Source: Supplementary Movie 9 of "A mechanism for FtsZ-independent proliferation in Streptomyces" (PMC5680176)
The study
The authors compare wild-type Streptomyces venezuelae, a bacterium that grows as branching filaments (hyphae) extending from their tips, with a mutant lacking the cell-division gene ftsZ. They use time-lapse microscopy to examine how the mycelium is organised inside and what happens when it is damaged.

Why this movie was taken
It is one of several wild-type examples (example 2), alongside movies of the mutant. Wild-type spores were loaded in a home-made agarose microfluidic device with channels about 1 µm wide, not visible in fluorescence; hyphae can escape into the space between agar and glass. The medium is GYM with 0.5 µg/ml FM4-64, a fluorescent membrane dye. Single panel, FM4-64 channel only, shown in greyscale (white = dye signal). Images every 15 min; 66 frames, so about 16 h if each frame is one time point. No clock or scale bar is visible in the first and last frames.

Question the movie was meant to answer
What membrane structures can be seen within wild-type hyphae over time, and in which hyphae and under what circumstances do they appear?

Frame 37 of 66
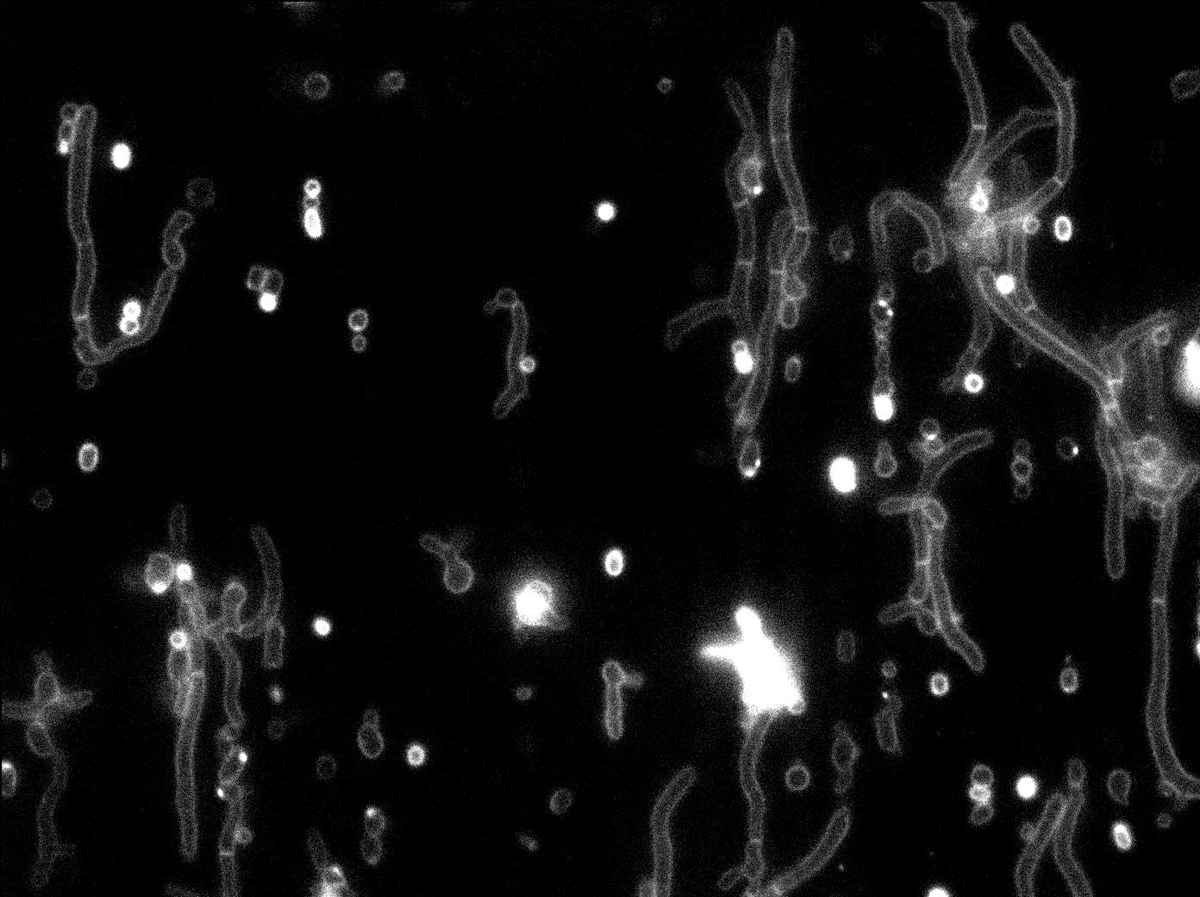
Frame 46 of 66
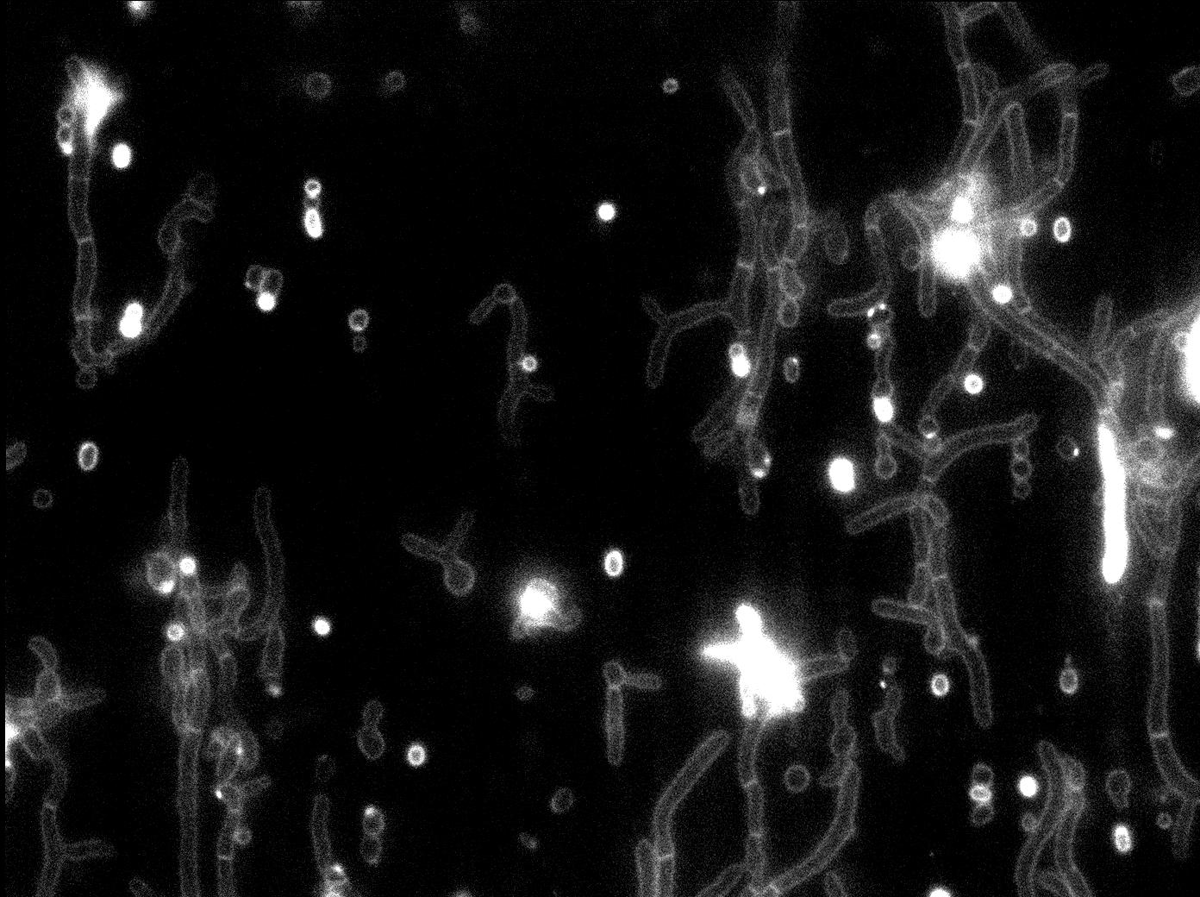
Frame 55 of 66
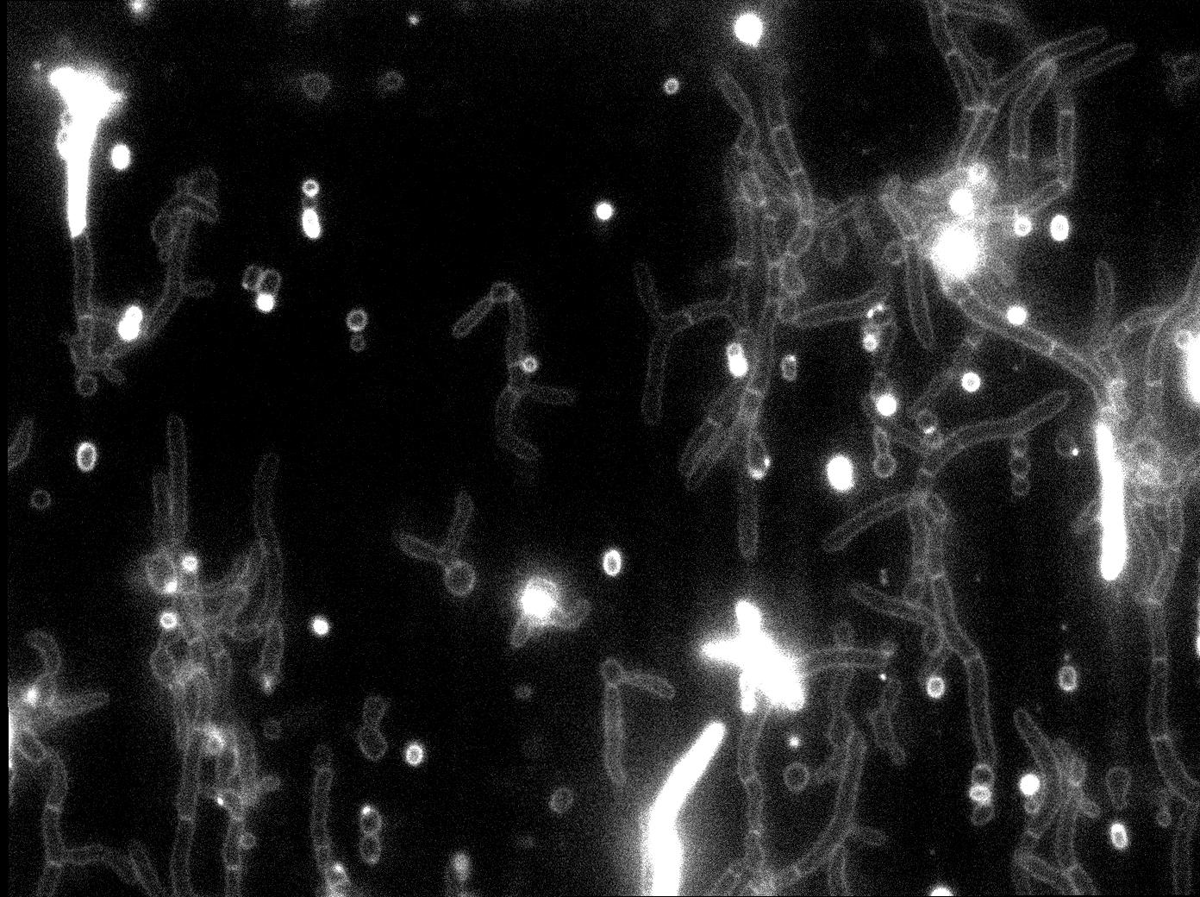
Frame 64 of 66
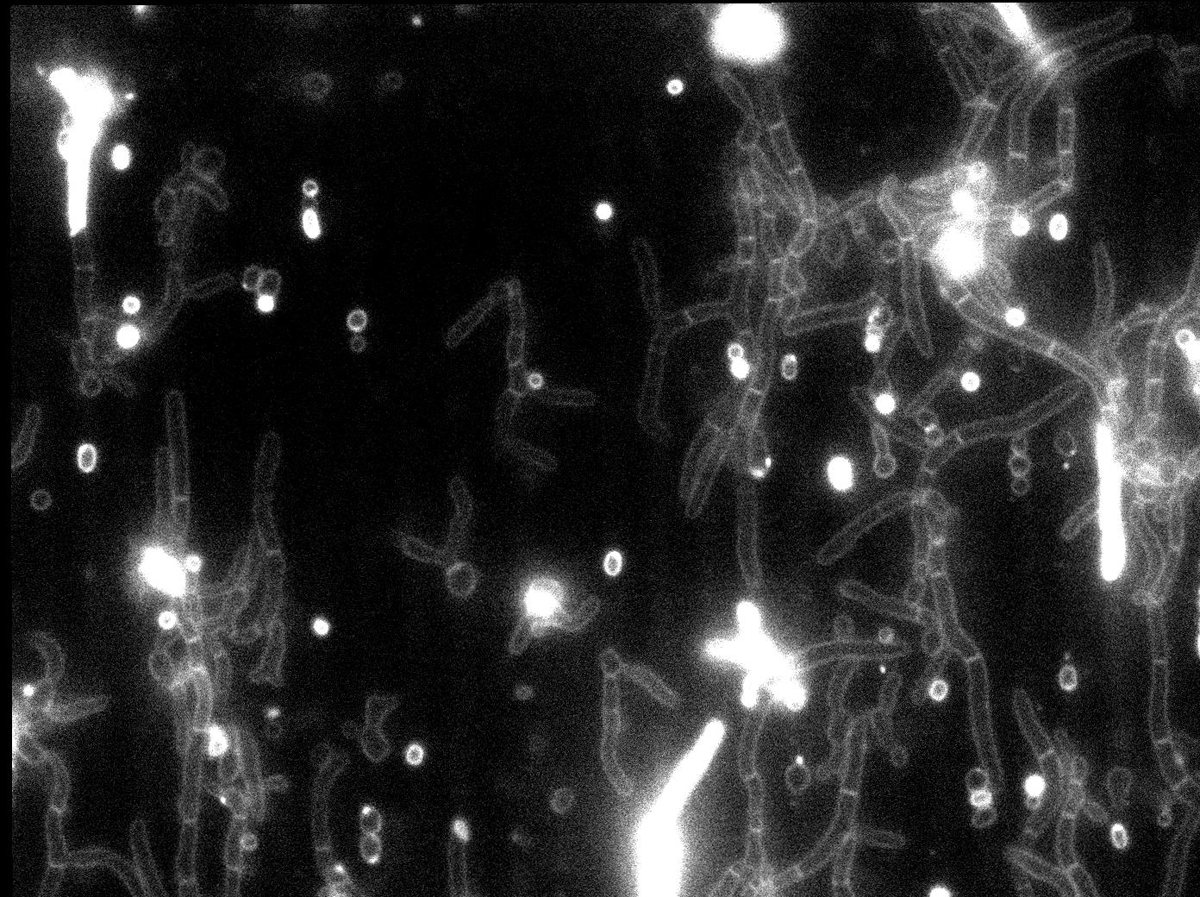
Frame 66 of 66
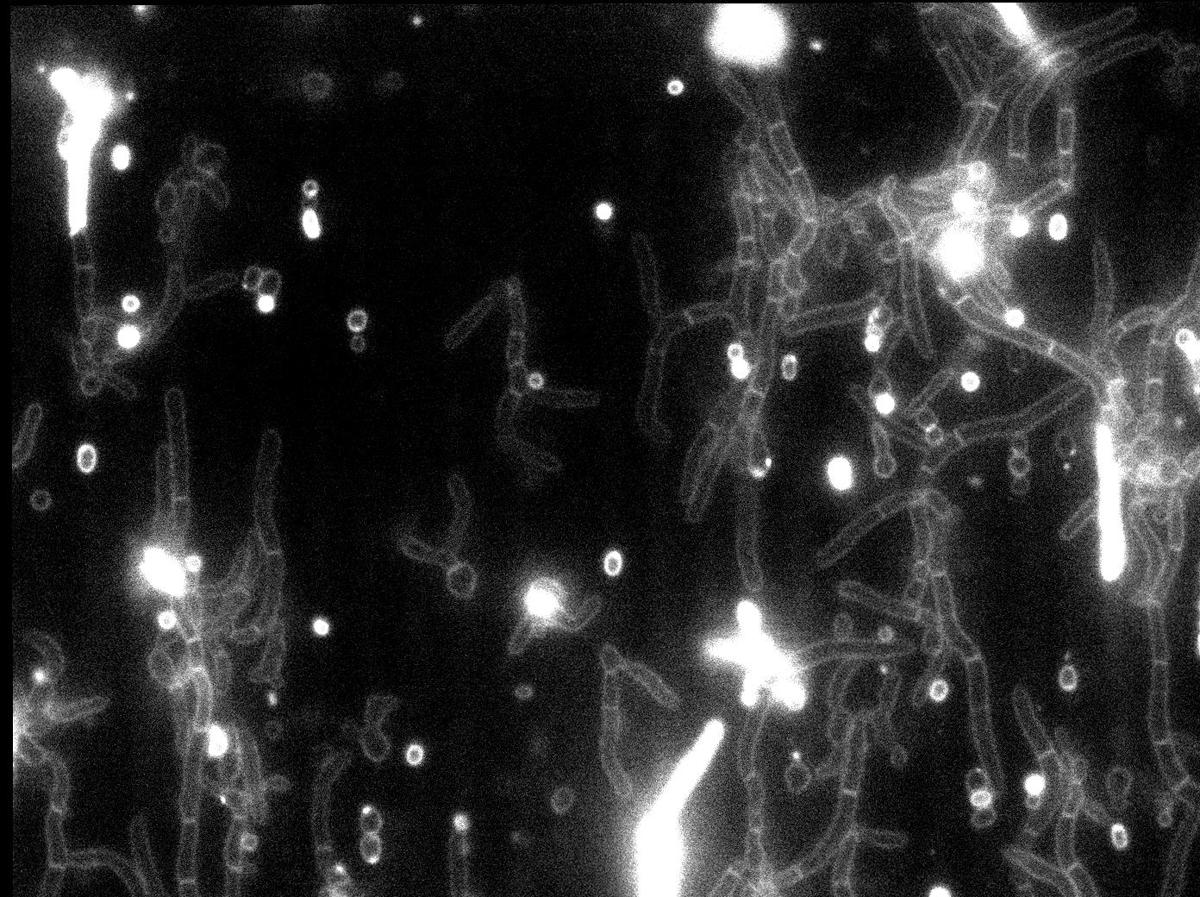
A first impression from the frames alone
Flooding passed a young transverse line but stopped for hours at an older one. Frames: a transverse line formed across the arm around frames 45-49. At about frame 50, FM4-64 signal filled the tip region past that line and ended sharply at the older line behind it. The hypha behind still had a dark interior and thin outline at frame 66. Known: FtsZ-dependent cross-walls divide wild-type hyphae, and Streptomyces cross-walls have been argued to be partly permeable. Inference: sealing ability may depend on septum age or completion, so an FM4-64 line alone need not mean a closed compartment. The alternative is that both compartments ruptured separately within one 15 min step.

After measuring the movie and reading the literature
Lysis crossed a new cross-wall, stopped at older
In one Streptomyces filament, a sudden dye-filled (apparently lysed) zone took in both sides of a cross-wall line about an hour old but stopped at one over three hours old; a second filament, where a line about 2.5 hours old was also taken in, shows that age alone is not established as the reason.

The cause is untested. Whether the young septum was open, weak or broken cannot be read from a clipped membrane dye every 15 min, and one of the two scoreable events argues against a simple age rule.

Streptomyces hyphae are divided by occasional cross-walls, and the source paper uses spontaneous bursts to argue that these confine death to one compartment. The first reader noticed a burst that seemed to ignore one FM4-64 line and respect another. In that one hypha the pixels bear it out. A line at y~240 becomes detectable at frames 36-37, and a second, nearer the tip, at frames 45-46; the second is still brightening at frame 49. From frame 49 to 50 the stretch between them jumps from 24 to saturation, while the stretch behind the older line stays near 30 and later forms another line, so it lives. The line taken in was 1-1.25 h old; the line that held was 3.25-3.5 h old.

A bright patch at the tip from frame 40 could suggest an earlier rupture. It is not one of this compartment: a live tip emerges beyond it, grows about 5 pixels per frame until frame 49, and collapses at frame 50. So both sides of the young line were intact, then failed in the same interval.

Of 7 flood-like events in this movie, 2 had a datable line in the flooded path. In the second, at frame 54, a line 2.5-3 h old at full brightness was also taken in, with signal beyond it to the image edge. That hypha also carried a line 1-2 frames old. Thus 2 of 2 scoreable floods contained a nascent line, but only 1 of 2 shows an older line holding, and the other shows an older-looking line failing. This fits rupture near unfinished septa as well as it fits slow sealing; two cases cannot separate them.

No other opened movie gave a scoreable flood: the two septate ones gave none on limited viewing, and the septum-free colonies fail nearly whole.

The paper calls containment usual, not absolute, and no text or figure viewed treats septum age. Photobleaching in S. coelicolor already found many transverse membranes permeable to GFP, including some with wall material. What is left as new is one lysis event bracketing a dated young and a dated older line. Faster imaging with a soluble reporter and ablation at known septum ages would decide.

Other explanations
1. The septum was closed but broken by the sudden pressure step, or rupture began at the unfinished septum so both neighbours failed (about 30%). For: a nascent line was present in 2 of 2 scoreable floods, and the ~2.5 h line in the second hypha also failed. Against: nothing available at 15 min sampling; n=2 gives no test of association.
2. Independent ruptures within one interval (about 12%). For: in the second flood a mature-looking line was included, so neighbours may die together from shared stress. Against: needs coincidence, and the next compartment back was spared in the main case.
3. Dye entry or saturation blooming without lysis (about 4%). Against: sharp basal edge at the line, the tip outline collapses in the same frame, persists to frame 66.
4. The young line is a fold or overlying hypha, not a septum (about 4%). Against: it spans the hypha at right angles like the older line. No wall label to exclude it.

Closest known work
Nearest: PMC4909990 (Celler 2016; opened by passages). GFP FRAP in S. coelicolor: 71% of tested membrane positions (N=91) cytosol-permeable, 29% impermeable; 71% permeable where wall material was present. Same: a stained transverse membrane need not be a closed barrier. Differs: diffusion not lysis, another species, no septum ages in the passages read. Left as new: one lysis event that includes a dated young line and stops at a dated older one.
PMC5680176 (source; opened): same containment by a cross-wall, no age analysis.
PMC4990651 (Yague 2016; opened by passages): stain-impermeable barriers and cross-membranes without detectable peptidoglycan; static, no lysis.
PMC8748795 (SepX 2022; opened by passages): S. venezuelae without cross-walls lyses frequently; protective role.
PMC2695808 (Schizophyllum; abstract only): youngest septum open, older ones increasingly closed, by laser dissection. Closest age analogue, but fungal pores.

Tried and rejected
- Tip rupture at frame 40 with resealing without a septum: suggested by the bright wedge, rejected because the tip grows on past it and width did not fall.
- Reading a step or surviving line inside the flood: impossible, clipped at 255.
- Age threshold: not supported as a rule, 1 of 2 scoreable floods included a line 2.5-3 h old.
- More floods to score: frames 36, 42, 43, 59, 62 gave no datable line inside the flood.
- Automated search in other movies: MOESM12/13 hits look like bright growth or overlaps on four-frame sheets only.
- Basal width after about frame 55 falls in the measurement (mean 14 to 8 px) as background rises; this is judged an edge-finding failure, not a real narrowing, and was not used.
- First draft called the frame 52-53 line untested; it has now been measured.

